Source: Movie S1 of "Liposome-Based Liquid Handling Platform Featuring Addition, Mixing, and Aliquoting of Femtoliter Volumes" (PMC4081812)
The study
The authors use giant unilamellar vesicles (GUVs, cell-free lipid bilayer sacs, typically 5 to 10 µm across, mainly POPC with cholesterol) as tiny containers for chemical and biochemical reagents. No living cells are filmed. Vesicles are filled with sugars, reagents and an inert polymer (20 kDa PEG). Two vesicles are brought into contact, an AC field holds them together, and short DC pulses are applied to fuse them.

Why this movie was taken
It is a further example accompanying the enzyme-reaction experiment. Two vesicle populations carry different fluorescent protein markers inside (R-phycoerythrin or Transferrin Alexa Fluor 647), shown here as two colours, red and green. Green is probably a display colour for the phycoerythrin marker, but the caption does not say which dye is which, nor whether reaction reagents are present. The colours report the vesicle contents, not the membrane. Single fluorescence panel; frame interval, pulse time and scale are not given.

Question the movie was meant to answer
What happens to the two vesicles' shapes and to the distribution of their two dyes over time when electric pulses are applied?

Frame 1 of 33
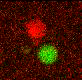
The system is a pair of cell-free lipid sacs, each a POPC–cholesterol bilayer sealing in sugars, crowding PEG and one fluorescent protein. Proteins this large (phycoerythrin is about 240 kDa, transferrin about 80 kDa) essentially cannot cross an intact bilayer, so each marker reports one vesicle's lumen. Hydration repulsion and the cost of rearranging lipids normally keep touching bilayers from merging. An AC field polarises vesicles so that they attract and line up, and a short DC pulse raises the voltage across the membranes until pores open. Where pores form in both bilayers at the contact, their edges can join into a neck, and the contents can then mix by diffusion. The experiment asks whether that happens here, and what shape the fused membrane takes.

For now the two compartments are separate. The vesicle with the probable phycoerythrin marker is round and filled throughout, as expected of a closed sac. Its neighbour, presumably holding transferrin, is less regular and tapers toward it, perhaps a membrane protrusion, a small attached vesicle or blur from motion. A dim gap remains between the bright lumens, so tight contact is not evident, and neither marker clearly fills the other vesicle. A faint body nearby, weak in both channels, may be a small or out-of-focus vesicle.

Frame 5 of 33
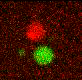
The two vesicles are drawing together but remain separate compartments. The phycoerythrin vesicle drifts steadily sideways while the transferrin vesicle edges toward it, so the gap narrows by about a quarter and the pair turns more nearly end to end. This is what dipole attraction in an AC field would produce: each polarised vesicle pulls its neighbour into line with the field. The field's direction is not shown, however, so drift or flow could contribute, especially as a small body nearby moves the same way as the phycoerythrin vesicle.

Both lumens stay about as bright and neither marker spreads into the other vesicle, so the bilayers still hold their proteins, with no sign yet of pore opening or fusion. The taper on the transferrin vesicle has faded without drawing in its neighbour, which argues against a lasting bridge. A brighter patch stays on one flank of the transferrin vesicle throughout. Free protein would even out inside one lumen, so a small vesicle of the same population probably lies over, under or inside its host and adds its signal. The nearby body now shows mainly the phycoerythrin marker, so it is probably a smaller vesicle of that population coming into focus.

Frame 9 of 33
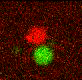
The transferrin vesicle has closed most of the remaining distance and now lies against, or almost against, the phycoerythrin vesicle, which has nearly stopped. About half of the approach came in one short step midway through the interval. Induced-dipole attraction strengthens steeply as vesicles near each other, so it fits this step, whereas a uniform flow does not: the small phycoerythrin-marked body keeps drifting while its large neighbour stays put.

The transferrin vesicle also carries a side lobe of the same marker, set off lately by a faint dim seam. It emerges on the flank where the bright patch lay, so it is probably that same small vesicle, stuck to its host and now rolled out to the side; a bud is possible.

Neither marker has entered the other lumen, and the phycoerythrin vesicle stays round. Slight overlap at the junction is within optical blur, so this looks like docking before fusion, with both bilayers still sealed to protein.

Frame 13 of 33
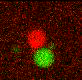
The two vesicles now behave as a docked pair: they shift a short way together, along the line joining them, while their spacing hardly changes. The small body to the side does not share this shift, so uniform flow is unlikely; field forces acting on the pair probably keep them pressed together.

The transferrin vesicle quickly loses its side lobe and looks rounder. A brighter patch returns on that flank and ends up on the side facing its partner. If the lobe had fused, its transferrin should have evened out by diffusion, so the small satellite vesicle has more likely rolled back over or under its host, adding its signal to the host's. It could be creeping toward the junction, where the field is strongest.

Another faint body, carrying mainly the phycoerythrin marker, sits beside the junction, and the earlier drifting body has stalled. Neither marker has entered the other lumen, so both membranes remain closed to protein.

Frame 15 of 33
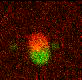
The two vesicles have very probably fused: a passage has opened between their lumens and phycoerythrin is entering the transferrin compartment. The pair stays docked and unmixed at first. Then, in a single frame step, the lobes' centres draw sharply together, the gap disappears, and the pair becomes one shorter, barely waisted body. This abruptness fits a DC pulse opening pores in both bilayers, whose joined edges then widen into a neck, although the pulse itself is not shown.

Phycoerythrin now reaches much of the transferrin side, strongest near the junction and weakest at the far pole, while its own side dims by about a fifth, as expected if it is being shared. Mere overlap of two closed vesicles would explain this less well. Mixing is incomplete, and a fairly sharp transferrin boundary remains.

Transferrin has spread much less, though the smaller protein should diffuse faster. Flow from the phycoerythrin vesicle may add to diffusion, or the dense transferrin patch at the junction may be a satellite vesicle still sealed. If the two markers were recorded one after the other, transferrin could also simply have been caught at an earlier moment of the mixing.

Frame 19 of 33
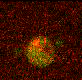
The two vesicles now form one compartment, which confirms fusion. In the first frame step, phycoerythrin and transferrin spread through most of the shared lumen, the sharp boundary breaks up, and the waist disappears. The remaining gradient then evens out more slowly. Transferrin's earlier lag was brief, as expected once a wide neck lets both proteins diffuse and flow freely.

Membrane tension probably drives the first rounding, since widening the neck removes its costly curvature. The vesicle soon becomes nearly round and about 30% wider than either starting vesicle, close to the 26% expected if two equal volumes pool into a sphere. Such a sphere needs about a fifth less membrane than the two vesicles supplied. The vesicle then does not hold this shape: its outline broadens to more than half again the starting width while both markers dim by about a third or less. Its edge stays as sharp, and the total signal hardly changes, so this is neither defocus nor leakage. The slack sac is probably flattening along the viewing direction, which would use part of the surplus membrane; swelling by water entry is less likely but not excluded.

One transferrin-rich patch persists on the former transferrin side. Free protein would have dispersed, which strengthens the case for a sealed satellite, attached or enclosed. The neighbouring small bodies remain unfused.

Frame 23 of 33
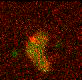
The fused vesicle is leaving its broad, rounded outline, a change that needs spare membrane. It first spreads and dims a little more and turns slightly oblong and angular. Then, within one frame step, it pushes out a narrow lobe on the side away from the transferrin patch. By the end it is slimmer and slightly bent, with a tapering waist but no visible separation, and its markers look a little brighter again. This fits a slack, flattened sac drawing itself into a thicker, narrower body, so the surplus membrane is probably now going into the new shape.

In other work, PEG-filled vesicles deformed into two joined spheres after fusion: a particle's centre cannot come closer to the bilayer than its own radius, and this deformation enlarges the volume open to it [PMC9229943]. That probably drives this lobe; AC stretching may contribute, but alone should give a more symmetric ellipsoid.

Both markers fill body and lobe, so the lobe is drawing on mixed contents rather than undoing fusion. The compact transferrin patch persists, still fitting a sealed satellite.

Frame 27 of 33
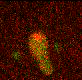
The fused vesicle keeps its elongated, lobed form and refines it slowly, in contrast to the quick emergence of the lobe. The body slims modestly and the whole sac becomes slightly longer, tapering into a lobe that carries both markers, with no clear break between them. The lobe is therefore probably still open to the body: budding has begun but no daughter vesicle has separated. Because the shape persists rather than springing back to a sphere, it looks less like a brief recoil from a pulse than a membrane settling into a preferred form, as expected if surplus area and PEG crowding favour budding. A maintained AC field could still help stretch it.

The transferrin patch moves from the body's flank to the pole opposite the lobe without dispersing, so it behaves as a sealed satellite. If it is outside, field attraction could draw it there; if enclosed, PEG exclusion could press it against the curved wall. Rotation of the vesicle could also bring it there.

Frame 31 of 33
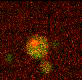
The fused vesicle completes its bud: the taper narrows into a neck, and the sac resolves into a large mother sphere and a daughter about half as wide. The waist tightens over several frames. In the last step the lumen signal between them falls to about half the daughter's, little more than blur from two neighbouring spheres would leave, and the mother rounds up. If the lobe were only field stretching, relaxation should have drawn it back in, so this supports budding driven by surplus membrane and PEG crowding.

Two spheres hold more membrane for their volume than one. From their widths, the daughter takes about a fifth of the area but only about an eighth of the volume, and the pair together accounts for roughly nine tenths of the starting volume and membrane. The new shape could therefore hold much of the surplus left by fusion. Both lumens carry both markers, so the daughter inherits mixed contents. Whether the membranes have separated is uncertain. In another movie of this study, daughters pulled apart with optical tweezers proved to be joined by a lipid tube, so a neck too thin to resolve may still join these.

The transferrin patch briefly bulges slightly past the mother's edge, then overlaps her interior, where phycoerythrin is not reduced. An attached outer satellite, lying above or below her, now seems likelier than an enclosed one.

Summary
Two cell-free lipid sacs, each sealing in PEG and a different protein marker, become one compartment and then divide its shape into two. Frame spacing is unknown, so times are frame numbers. In frames 1–9 the vesicles draw together while each bilayer holds its marker in; dipole attraction in the AC field probably drives this. They stay docked and unmixed through frame 14. In frame 15 the gap has vanished and phycoerythrin (probable dye assignment) is entering the transferrin compartment, as expected if pores in both bilayers have joined into a neck. By frame 17 the neck has widened into a round sac about 30% wider than either parent, with most contents mixed by diffusion, perhaps helped by flow. Two spheres supply more membrane than one sphere of their pooled volume needs. In frames 18–21 the slack sac broadens and dims without losing signal, probably flattening. By frame 23 it extends a lobe, probably using this surplus, with PEG crowding favouring budding. By frame 31 the lobe has become a smaller daughter sphere beside a round mother, both carrying both markers.

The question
The movie answers partly. It shows clearly that two separate vesicles (frames 1–14) fuse (frame 15), round up with largely mixed dyes (frame 17), broaden (frames 18–21), elongate (frames 22–30) and bud into unequal spheres (frame 31). The last two frames repeat frame 31, so the two-sphere state is seen once and its persistence is not shown. The dyes go from segregated to shared, and mother and daughter both keep the mixture, apart from one transferrin-rich patch. It cannot show that pulses caused each step, because pulse times and field direction are not given and no unpulsed pair appears. Nor does it separate PEG crowding from surplus membrane or field stretching as the cause of budding. With only the lumens labelled, a thin neck joining the two spheres would go unseen; the study's other movies show budded daughters still joined by a lipid tube (Movie S2) and report complete fission on cooling to 4°C (Movie S3).

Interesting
1. *Unequal budding.* The daughter takes about a fifth of the area but an eighth of the volume, so surplus membrane may set its size. Moderate confidence, as widths are blurred. Test: label the membrane, and vary PEG and vesicle size. Bleaching the daughter would show whether a neck still connects it.

2. *A transferrin-rich patch that never mixes.* It is visible on the transferrin vesicle from the first frames, rolls out as a side lobe (frames 6–9) and survives fusion and budding, so it is probably a small satellite vesicle that stayed sealed while its host fused. Induced membrane voltage rises with size, and larger cells are porated before smaller ones [PMC5967737], so a small vesicle may escape poration. Fairly confident that it is sealed, less so that it lies outside; a protein aggregate is possible. Test: z-stacks, membrane dye and stronger pulses.

3. *A slack stage before budding.* Between rounding and lobe formation the outline grows to more than half again a parent's width while total fluorescence stays nearly constant. Flattening would fit the spare membrane and may be the step that makes budding possible. Moderate confidence, since swelling is not excluded. Test: z-stacks with a membrane dye.

4. *Lopsided early mixing.* At frame 15 phycoerythrin has crossed further than transferrin, although the larger protein should diffuse more slowly. A tension or pressure difference may have pushed flow through the new neck. Low confidence, since overlap, the satellite or recording the two markers at slightly different moments could mimic this. Test: faster simultaneous imaging, swapped dyes and controlled osmotic differences.

